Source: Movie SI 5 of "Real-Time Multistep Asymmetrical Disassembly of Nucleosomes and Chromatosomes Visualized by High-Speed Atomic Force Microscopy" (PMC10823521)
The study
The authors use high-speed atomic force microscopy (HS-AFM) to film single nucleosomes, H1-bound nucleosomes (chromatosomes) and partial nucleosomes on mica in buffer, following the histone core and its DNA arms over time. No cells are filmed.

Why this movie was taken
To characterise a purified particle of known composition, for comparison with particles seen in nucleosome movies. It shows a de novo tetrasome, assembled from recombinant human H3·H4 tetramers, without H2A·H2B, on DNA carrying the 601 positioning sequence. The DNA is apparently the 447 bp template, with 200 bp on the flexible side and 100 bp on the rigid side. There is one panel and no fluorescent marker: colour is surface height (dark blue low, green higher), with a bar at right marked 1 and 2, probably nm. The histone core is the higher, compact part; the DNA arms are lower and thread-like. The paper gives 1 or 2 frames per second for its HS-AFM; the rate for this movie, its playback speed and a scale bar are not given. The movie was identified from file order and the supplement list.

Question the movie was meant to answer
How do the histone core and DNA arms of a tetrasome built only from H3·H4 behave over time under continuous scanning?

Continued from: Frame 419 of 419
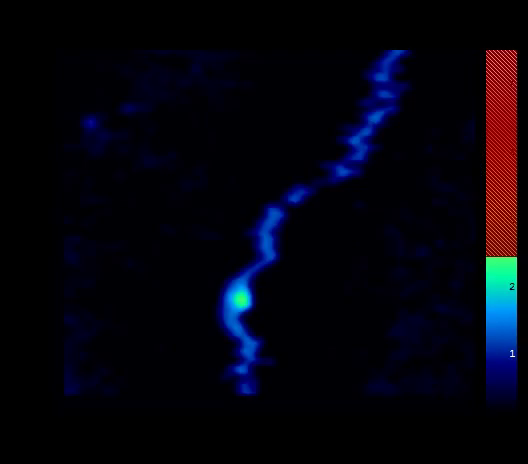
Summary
A tetrasome is an (H3·H4)₂ tetramer that holds DNA around the dyad with no H2A·H2B to secure the outer turns. The 419 frames hold 169 distinct scans, so at the paper's 1–2 scans per second they span about 1.5–3 minutes. From frames 1 to about 262, the tetramer stayed at a sharp DNA bend, about 2.5 nm high, while the two arms paired and pinched. Over frames 262–272 the core fell to about 2.1 nm. It then averaged about 2.25 nm until frame 347, with a smaller raised area and a wider, more persistent entry-exit loop; the arms opened fully for four scans (274–283) and re-paired. By frame 349 the core had fallen to about 1.6 nm. It recovered to 2.1–2.4 nm, but was no longer fixed at the bend. From frame 354 to 412 it shifted between the bend and both strands of a loop, averaging about 2.0 nm, probably as histone–DNA contacts loosened and re-formed. The arms separated again by frame 412, with more DNA traceable than at the first opening. By frame 419 the hairpin had opened into a nearly straight path, with a compact core of about 2.4 nm still attached.

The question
Largely answered for this one particle. The core stays on the DNA throughout. It is first full-sized and fixed (1–262), then smaller but still at the bend (267–347), then low, variable and mobile along the DNA (349–417). The arms move throughout, and the particle can be a hairpin or almost straight (419). The edges of the scanned area shift between frames, so the movie was probably aligned. Against a speck on the mica, the core kept its place within a few pixels for most of frames 1–262, apart from one jump of about half its width near frame 167, in which the speck itself may have moved; the offset wanders much more after frame 342. In the hairpin, sliding, hopping and rewrapping cannot be separated, nor is the tip's effect or the histone composition visible.

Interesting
1. The tetramer changes from fixed to mobile at about frame 349. It may have left its preferred 601 position after its contacts loosened. With the arms open (412–415), one arm lengthened as the other shortened and their total stayed constant, which favours sliding; in the hairpin I am not sure of sliding. Faster scans of many tetrasomes, with end-labelled DNA and varied tip force, would test this.

2. The core shrinks in stages (about 2.5, 2.25, then 2.0 nm), while the DNA keeps its height of about 1 nm. The traceable DNA is nearly a fifth longer at 412–418 than at 274–283, about 70 bp if the whole template is in view, close to what a tetramer wraps. Progressive unwrapping with the histones retained is the simplest reading, and the 2.4 nm core at 419 suggests it can reverse. I am moderately confident. Tilting, brief separation of the H3·H4 dimers, or loss of an extra histone unit remain possible, because (H3·H4)₂ can also assemble into larger particles on DNA when in excess [PMC9388122]. Single-molecule FRET between histone and DNA, or crosslinking the H3–H3 interface, would help.

3. The DNA stays bent without a core at the bend (frame 392), yet straightens with the core attached (419). Arm pairing or mica may hold the hairpin; the straight form could be little wrapping or nearly a full turn. My confidence is moderate for the first, low for the second. Varying salt and mica coating, and measuring free arm lengths in a larger scan, would test both.

